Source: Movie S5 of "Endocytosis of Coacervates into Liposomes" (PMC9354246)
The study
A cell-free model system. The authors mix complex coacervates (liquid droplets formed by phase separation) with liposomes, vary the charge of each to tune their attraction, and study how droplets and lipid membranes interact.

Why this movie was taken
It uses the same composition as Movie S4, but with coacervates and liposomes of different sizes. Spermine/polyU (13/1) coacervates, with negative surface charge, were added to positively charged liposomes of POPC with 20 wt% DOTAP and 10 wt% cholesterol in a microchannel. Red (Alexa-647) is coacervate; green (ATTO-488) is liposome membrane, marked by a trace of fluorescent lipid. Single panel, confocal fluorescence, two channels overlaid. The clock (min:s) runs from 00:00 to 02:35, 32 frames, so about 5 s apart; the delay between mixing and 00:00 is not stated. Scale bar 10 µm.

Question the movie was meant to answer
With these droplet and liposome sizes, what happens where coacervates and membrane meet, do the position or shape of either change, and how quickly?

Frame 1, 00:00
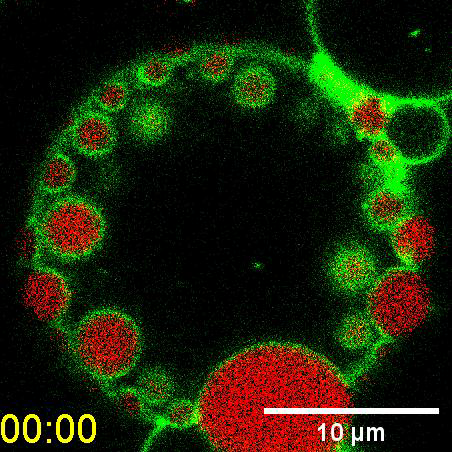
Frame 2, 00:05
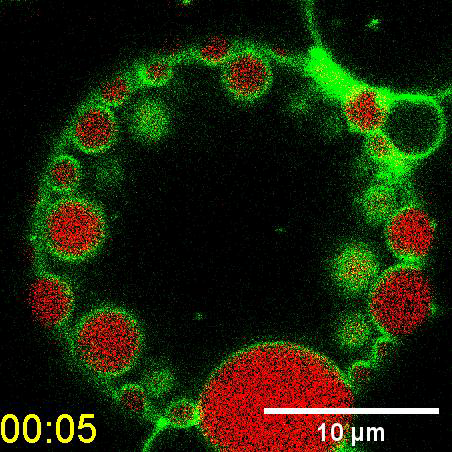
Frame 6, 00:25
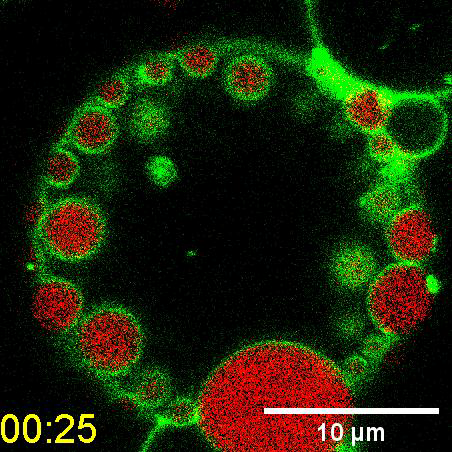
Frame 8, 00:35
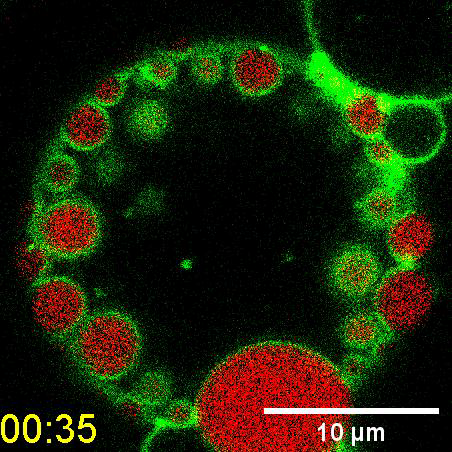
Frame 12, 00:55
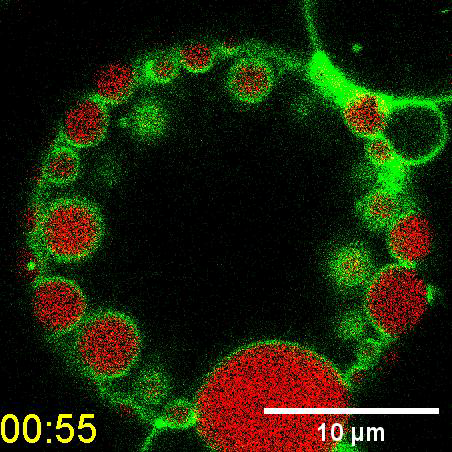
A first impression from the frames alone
A coacervate held in the lipid junction is persistently notched and shows lipid and coacervate signal in the same place. Seen: the larger droplet in the junction is not round. The side facing the small neighbouring liposome has an angular notch filled by a patch of mixed lipid and coacervate signal, and this shape and patch keep the same place from the first to the last frame. A second, much smaller speckled spot sits inside the lipid band further up and also recurs in one place. My summary said droplets stay round, and this one is an exception. Known: a liquid droplet alone relaxes to a sphere, so a lasting notch needs a sustained force or a wetted solid-like surface. Inference: the droplet may be wetting several membranes at once as a capillary bridge, or lipid may be folded into or mixed with the coacervate, forming a lipid-rich complex. Blur from membrane above or below could also give the overlap.

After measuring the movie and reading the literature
The droplet's "notch" is a colour-overlay illusion
A droplet that looked permanently notched shows no notch in its own colour in any of 32 frames; a bright patch of membrane dye covers part of the droplet's nearly undiminished signal.

There is no z-stack of this junction and part of its green signal is clipped, so the depth of the lipid cannot be tested. What can be tested is whether the coacervate is a liquid droplet held out of round. The notch is not there. In its own channel the red edge, where the overlay shows a bite, lies at 19.5-25.2 px in single frames and at full radius in 32 of 32. When the patch is blanked the same test gives 11.8-14.0 px and passes 0 of 32, so a real notch would have been found. The droplet is nearly round, radius about 1.2 µm, with flattening of at most 0.12 µm near contacts; its shape error is above two rim droplets and similar to a third.

The second half of the observation holds. A patch covering 6% of the disc carries strong lipid signal (207 against 44 in the core) with mean red at 97% of matched controls. The red is not perfectly kept: it is below 0.9 of control in 9 of 32 frames and about 5% low in the innermost part. The inner border is constant in 8 of 8 time bins while droplet and small liposome slide together by about 0.4 µm. Bleed-through gives at most about 17 of 107 units. The speckle in the lipid band is real, and is two small red spots.

The simplest account, inferred rather than seen, is that folded or aggregated lipid overlies or hugs a nearly round droplet and green masks red. Movies S3, S4 and S6 show similar overlaps, with red within 10% of the rest or higher in 7 of 10, 11 of 14 listed and 5 of 5 hits; in three hits each in S3 and S4 red fell by 18-26%. These are repeated frames, not independent droplets.

Local mixing of lipid and coacervate remains possible at about 10-12%. The patch edge is as sharp as a membrane, which argues against distant blur, although clipping can sharpen edges. The temporal correlation of the two colours in the patch is lower than in every control, so it does not support mixing.

Figure S6a prints this field but follows another droplet, and page 12 warns that images are 2D sections. The nearest paper opened, PMC12097097, already notes lipid signal inside coacervates and uneven coats from lipid aggregates. The finding is a display artefact plus an ordinary overlap in one droplet.

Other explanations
1. Lasting notch by capillary bridging or a solid wall. AGAINST: full red radius in 32/32 frames. FOR: flattening of at most 0.12 µm near contacts. Under 5% as cause of the notch. That the droplet touches several membranes is plausible, but untested as a capillary bridge.

2. Lipid mixed into the coacervate locally (lipid/RNA complex). FOR: sharp patch edge and nearly full red. AGAINST: core green 44, close to the fitted background of the empty liposome's inner edge (33-46), so no general partitioning. The red/green pixel correlation over time is 0.30 in the patch, lower than in the core (0.37), rotated patches (0.34-0.42) and background (0.74), so it gives no support for mixing. Not excluded; about 12%.

3. Lipid displacing coacervate in the plane. FOR: red 3-5% low on average, <0.9 in 9/32 frames. AGAINST: full displacement would leave about 10% of core red (blanked control 0.09, real 0.85). Partial displacement through part of the optical section is possible; about 8%.

4. Bleed-through. AGAINST: at most about 17 of 107 red units. Rejected as main cause.

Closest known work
NEAREST OPENED: PMC12097097 (by search words), coacervate-liposome hybrids: free lipids often partition inside coacervates, lipid aggregates give non-uniform coats, and droplets with significant membrane signal inside were excluded from the count. Same kind of two-colour overlap; different preparation. What is left as new here: nothing established, only the unresolved depth of one patch.
- PMC9354246 (source, opened): same movie; wetting and wrapping; no notch reported.
- PMC9965763 (review, opened by search words): condensate bridge between two membranes and capillary forces; a frame for rival 1, not this case.
- PMC11214096 (opened by search words): double-membrane sheets at condensate interfaces, resolved by 3D STED because confocal does not resolve them; same imaging limit, different system.
- PMC11919390 (abstract only, not opened): optical aberrations alter apparent condensate contact angles.

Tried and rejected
- Threshold segmentation merged the junction droplet with its small neighbour and gave false aspect ratios near 0.4; a registration on that merged mask was off-centre. Replaced by circle fits.
- Bleed-through tested on coacervate-free lipid and rejected.
- Edge sharpness as a depth test: inconclusive, because about 30% of patch pixels are clipped.
- A red/green temporal correlation of 0.30 looked like weak support for mixing; its controls are higher (0.34-0.74), so it was dropped.
- Automatic overlap scan: hits in S6 5/97, S4 20/189, S3 10/218, main 1/63 droplet instances. These are repeated frames, not independent droplets, and the scan caught the main junction droplet only once, so they are not rates.

